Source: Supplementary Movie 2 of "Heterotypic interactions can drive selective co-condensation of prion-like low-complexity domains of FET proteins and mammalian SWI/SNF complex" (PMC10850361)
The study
The authors examine prion-like domains (PLDs), disordered low-complexity protein regions, from FUS and from subunits of the mSWI/SNF chromatin remodelling complex. Using purified proteins and cultured cells, they test whether and how different PLDs form condensates and interact with one another.

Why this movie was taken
It is part of a light-activation test in living HEK293T cells co-expressing two constructs. OptoFUS-PLD-NLS (Cry2-mCherry-FUS PLD with a nuclear localization signal; red) can be driven to condense by blue light (488 nm), through Cry2 oligomerization. GFP-SS18 PLD (green) is not fused to Cry2. The cell shown already contains GFP-SS18 PLD clusters at the start. Laser scanning confocal imaging at 37 °C. Panels, judged from the colours: left, green channel; middle, red channel; right, merge. The printed clock runs from 00:00 to 01:10 (apparently min:s), 36 frames, so about 2 s apart. Scale bar 10 µm.

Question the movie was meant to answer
When blue light is applied, how does the distribution of OptoFUS PLD change over time, and what spatial relation, if any, does it have to the GFP-SS18 PLD clusters?

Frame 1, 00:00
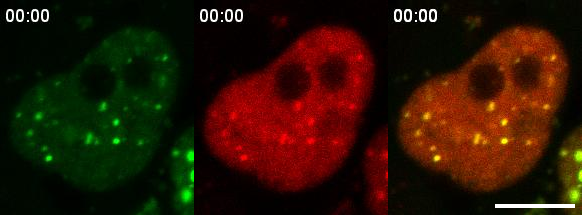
The nucleus of this HEK293T cell holds two disordered, low-complexity proteins that can be compared directly. GFP-SS18 PLD, from an mSWI/SNF subunit, has already condensed without any light switch: a dozen or more small clusters stand out from a dilute pool in the nucleoplasm. OptoFUS-PLD, kept in the nucleus by its NLS, is still mostly dissolved, filling the nucleoplasm almost evenly. Both proteins are largely excluded from two round compartments, almost certainly nucleoli.

PLDs like these are known to associate through many weak contacts, often involving tyrosines, and condense once concentration or valence is high enough. Blue light makes Cry2 oligomerize within seconds, linking FUS PLDs into multivalent assemblies and lowering the concentration they need to condense. The experiment asks whether those assemblies then form anywhere in the nucleoplasm or preferentially at SS18 clusters.

OptoFUS is already modestly enriched at many SS18 clusters, well short of a separate dense phase. This suggests SS18 PLD clusters recruit some FUS PLD before much activation, through PLD–PLD contacts. GFP bleed-through could contribute, and the 488 nm light that excites GFP also activates Cry2, so this frame may not be fully dark-state.

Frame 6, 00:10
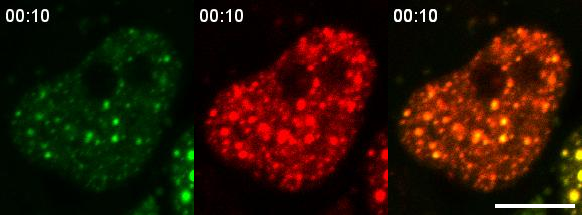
Blue light has pushed OptoFUS-PLD past its condensation threshold. Within the first 2 s the nearly uniform pool breaks into foci throughout the nucleoplasm, while the nucleoli stay largely free of them. Over the next 8 s the foci grow and brighten as the protein between them thins out, so the early burst gives way to slower growth, probably by capture of dissolved protein plus some fusion of close neighbours.

The SS18 PLD clusters act as preferred sites: the spots already slightly enriched in OptoFUS become some of its strongest foci. They are not required, though, because many foci arise where no distinct SS18 cluster was visible.

GFP-SS18 PLD, which has no Cry2, also turns from smooth to granular, with faint new puncta at many OptoFUS foci. This suggests that FUS condensates recruit dissolved SS18 PLD in turn, through PLD–PLD contacts. GFP bleed-through cannot explain strong OptoFUS foci where GFP is weak, though minor channel crosstalk remains possible.

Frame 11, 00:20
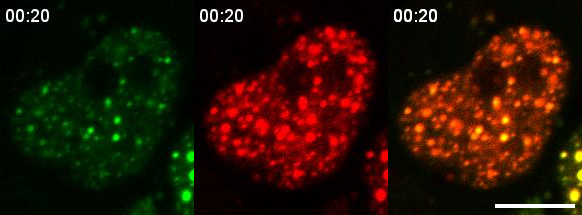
Condensation has moved from rapid appearance to slow coarsening. Over these 10 s OptoFUS-PLD forms no comparable new burst; its foci become slightly fewer and better defined, and the dimmest nucleoplasm loses about a tenth of its signal, so they are probably still drawing in dissolved protein from a depleted pool. GFP-SS18 PLD keeps following: its typical enrichment at OptoFUS foci climbs from about 1.7 to 2.0 times the dilute pool.

Most condensates only jiggle around fixed positions, probably because the surrounding chromatin confines them. Where neighbours do touch, as in the crowded centre, they form lobed clumps that do not round up within 10 s. That could mean slow fusion of Cry2-crosslinked material, or separate droplets overlapping in the optical section.

The original SS18 PLD clusters do not all behave alike. The bright central ones persist and stay paired with OptoFUS. At the flank farthest from the nucleoli, one bright cluster abruptly loses more than half its GFP between about 00:16 and 00:20, and another fades, yet strong OptoFUS condensates remain at both places. Nearby, an initially faint SS18 spot becomes one of the brightest. SS18 PLD may be redistributing among OptoFUS condensates, or small SS18-rich cores may be moving out of and into the section while the larger OptoFUS bodies stay in it.

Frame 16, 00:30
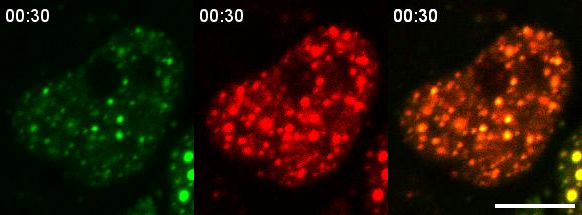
The system is close to a plateau: OptoFUS-PLD makes no new burst of foci, and nearly all its condensates persist with only small local shifts. Most of the light-driven redistribution was therefore finished within about 20 s, leaving slow rearrangement of existing assemblies.

Their shapes give mixed clues to their material state. An elongated SS18-containing condensate below the larger nucleolus becomes compact and nearly round over several seconds, as a liquid-like body relaxing under surface tension would, although tilting or moving through the optical section could look similar. In the crowded centre, by contrast, one clump loosens into separate lobes and another stays elongated. This favours the earlier idea that some clumps are neighbouring droplets overlapping in the section rather than slowly fusing.

The bright central SS18 PLD clusters keep their OptoFUS partners as they shift, strengthening the case for physical association. GFP-poor OptoFUS condensates also persist, so the two PLDs still have not reached a uniform mixture.

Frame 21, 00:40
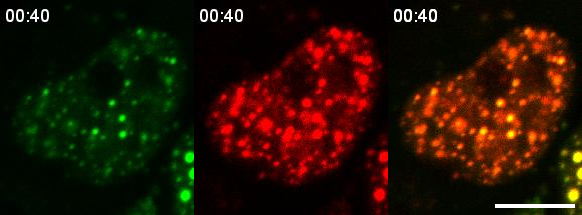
The system makes no new burst of OptoFUS-PLD condensates, but it has not quite reached balance. The dimmest nucleoplasm loses about another 10% of its OptoFUS signal over these 10 s, while the nucleus as a whole loses only 3–4%, so bleaching alone is unlikely to explain it and existing condensates are probably still capturing some dissolved protein. GFP-SS18 PLD enrichment at typical foci, by contrast, has levelled off at about twice the dilute pool.

Local rearrangement gives mixed evidence on material state. The SS18-containing condensate below the larger nucleolus stays nearly round, which supports the earlier hint of liquid-like relaxation. Yet a small condensate stays beside the larger one between the nucleoli for the whole 10 s without being absorbed, a lobed clump in the crowded centre draws only into a short rod, and neighbours near the nuclear edge remain lined up as a bar. Crosslinking by Cry2 or confinement by chromatin could slow fusion, though partners at different depths would look the same. In simulations of nucleoli, the chromatin network alone is enough to hinder coalescence (PMC8613291).

The central GFP-SS18 PLD clusters shift only a fraction of a micrometre, partly with the whole nucleus, and keep their OptoFUS partners. Condensates with comparatively little GFP also persist, so the two PLDs remain associated but unevenly mixed.

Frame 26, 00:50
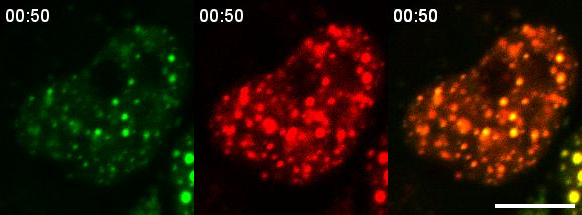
OptoFUS-PLD condensates now give the clearest sign yet that they can coalesce. The bar of neighbours near the nuclear edge, beside the smaller nucleolus, becomes one round body within a single 2-s step, from 00:42 to 00:44, and stays nearly round to the end of the interval. At the same step the faint GFP-SS18 PLD spots along the bar disappear while the remaining bright spot gains roughly a fifth in GFP signal and keeps it, as expected if the partners' SS18 PLD joined one droplet. Surface tension acting on liquid-like material would explain this. Even so, one partner could have left the optical section just as the other moved fully into it.

Other neighbours do not follow. The lobed SS18-containing condensate just below becomes rounder only intermittently and keeps a small separate neighbour, condensates below that nucleolus gather into an irregular band, and the central clump stays lobed. Local chromatin confinement or differing Cry2 crosslinking could explain why fusion is not universal.

Elsewhere no new burst appears, loss from the dilute OptoFUS pool slows, and the central SS18 clusters keep their OptoFUS partners as the nucleus shifts by about a third of a micrometre and turns by about 2°.

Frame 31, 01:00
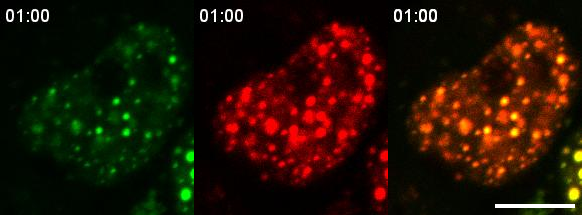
The system is now close to a true plateau: OptoFUS-PLD forms no new burst, its dilute pool barely changes, and most condensates keep their identity while the nucleus drifts slightly. What stands out is how unevenly touching condensates mix. In the crowded centre, a GFP-SS18 PLD-rich body sits against a GFP-poor OptoFUS lobe for the whole 10 s, and the pair just above it does the same. The poor lobe of that upper pair is not empty of SS18 PLD: it holds about twice the dilute pool, against at least eight times in its neighbour. Near the nuclear edge farthest from the nucleoli, an elongated condensate keeps an SS18-rich tip and an OptoFUS-rich tail. The two PLDs therefore associate without becoming uniform. Slow exchange through Cry2-crosslinked material, or a preference of each PLD for its own kind, could explain this, but so could neighbours at different depths that never truly touch.

The irregular band below the smaller nucleolus resolves back into separate foci, so it was probably a passing alignment rather than a fusion intermediate. Beside that nucleolus, the body formed from the bar stays nearly round, consistent with coalescence, but the SS18-containing condensate below it becomes elongated and lobed again, so its earlier rounding was not completed fusion.

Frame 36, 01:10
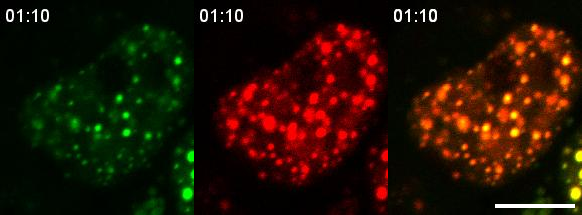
The condensates are at a steady plateau but are being carried by their nucleus. The nucleus turns by about 3°, opposite to its smaller turn between 00:40 and 00:50, so condensates at the nucleolar end and the opposite flank shift by half a micrometre or more in different directions, while those near the centre barely move. Most keep their neighbours through the turn, as expected if chromatin holds them in place.

OptoFUS-PLD makes no new burst, and the crowded group at the nucleolar tip resolves into separate foci instead of fusing. The SS18-containing condensate below the larger nucleolus, which had become round, lengthens again as the nucleus turns. Its earlier rounding may therefore have been a tilting body or shifting neighbour rather than irreversible fusion. In the centre, the GFP-SS18 PLD-rich body still sits against its GFP-poor OptoFUS lobe without evening out.

Over the whole movie, light condensed OptoFUS-PLD within seconds, preferentially but not exclusively at existing SS18 PLD clusters. The pairing lasted at the central clusters, although several clusters at the far flank lost most of their visible GFP while OptoFUS remained. Shared movement alone cannot prove binding, but early enrichment and persistent overlap together favour PLD–PLD attraction.

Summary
PLDs attract one another through many weak contacts and condense once concentration or valence is high enough. At 00:00 GFP-SS18 PLD already forms small nuclear clusters, while OptoFUS-PLD is mostly dissolved and only modestly enriched at many of them. Blue light makes Cry2 oligomerize, raising the effective valence of the FUS PLD. OptoFUS condenses across the nucleoplasm within about 2 s, and its foci grow as the dilute pool thins, quickly until about 00:10–00:20 and then slowly until about 00:50. GFP-SS18 PLD, which lacks Cry2, also becomes granular, probably because FUS condensates recruit it; its typical enrichment at OptoFUS foci rises until about 00:30 and then holds near twice the dilute pool. From about 00:20 there is no new burst, and most condensates move little within a nucleus that drifts and turns by a few degrees. One bar of neighbours beside the smaller nucleolus appears to coalesce between 00:42 and 00:44, but most neighbours do not, and other apparent roundings reverse, probably because of chromatin confinement, Cry2 crosslinking or overlap at different depths. Nucleoli stay largely free of condensates throughout.

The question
On illumination, OptoFUS-PLD changes from nearly uniform to many nuclear condensates within seconds, then changes only slowly. The existing SS18 PLD clusters are preferred sites: OptoFUS is modestly enriched there at 00:00, strongly enriched within seconds, and still paired with the trackable central clusters at 01:10. They are not exclusive sites, since by 00:10 roughly two thirds of the foci lie where no clear SS18 cluster was visible. Several SS18 clusters at the far flank lose most of their visible GFP while OptoFUS stays, so the pairing is not fixed everywhere. The movie clearly shows the redistribution and the lasting central overlap. It answers only partly whether the clusters seed FUS condensation through direct PLD–PLD binding, because it lacks a true dark state, bleed-through controls and a cell without SS18 PLD. Supplementary Movie 1 helps: in a cell with few SS18 clusters, OptoFUS still condenses within 2 s and SS18 PLD joins it, so pre-existing clusters bias the sites but are not required.

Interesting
First, dissolved GFP-SS18 PLD becomes punctate at many new OptoFUS foci, suggesting recruitment works both ways. I am moderately confident. In Supplementary Movie 1 a GFP spot inside a nucleolus gives almost no OptoFUS signal, which argues against strong GFP bleed-through, but crosstalk in the other direction is untested. Single-label controls, GFP alone in place of GFP-SS18 PLD, and tyrosine mutants would test it.

Second, SS18-rich and FUS-rich bodies stay side by side without evening out, for example in the centre at 01:10. This could reflect slow exchange or a preference of each PLD for its own kind. It is notable because full-length SS18-EGFP condensates in embryonic stem cells recover in about 10 s after bleaching (PMC8253816), so slow exchange would point to an effect of the Cry2-linked FUS. The difference in composition is clear, but true contact is uncertain. Two-colour FRAP and fast z-stacks could separate these explanations.

Third, abundant SS18 PLD may capture FUS before it condenses independently. A neighbouring cell, only partly in view, has larger, brighter SS18 clusters, and by 00:20 its visible OptoFUS lies mainly in them. The three movies agree: at 00:02, about 90% of the OptoFUS signal in foci sits at pre-existing SS18 spots in the cell of Supplementary Movie 3 with prominent SS18 condensates, about 60% in the main cell here, and about 30% in Supplementary Movie 1. Confidence is still low, with few cells and differing OptoFUS levels. Counting OptoFUS foci outside SS18 clusters against the expression of both proteins across many cells would test this.

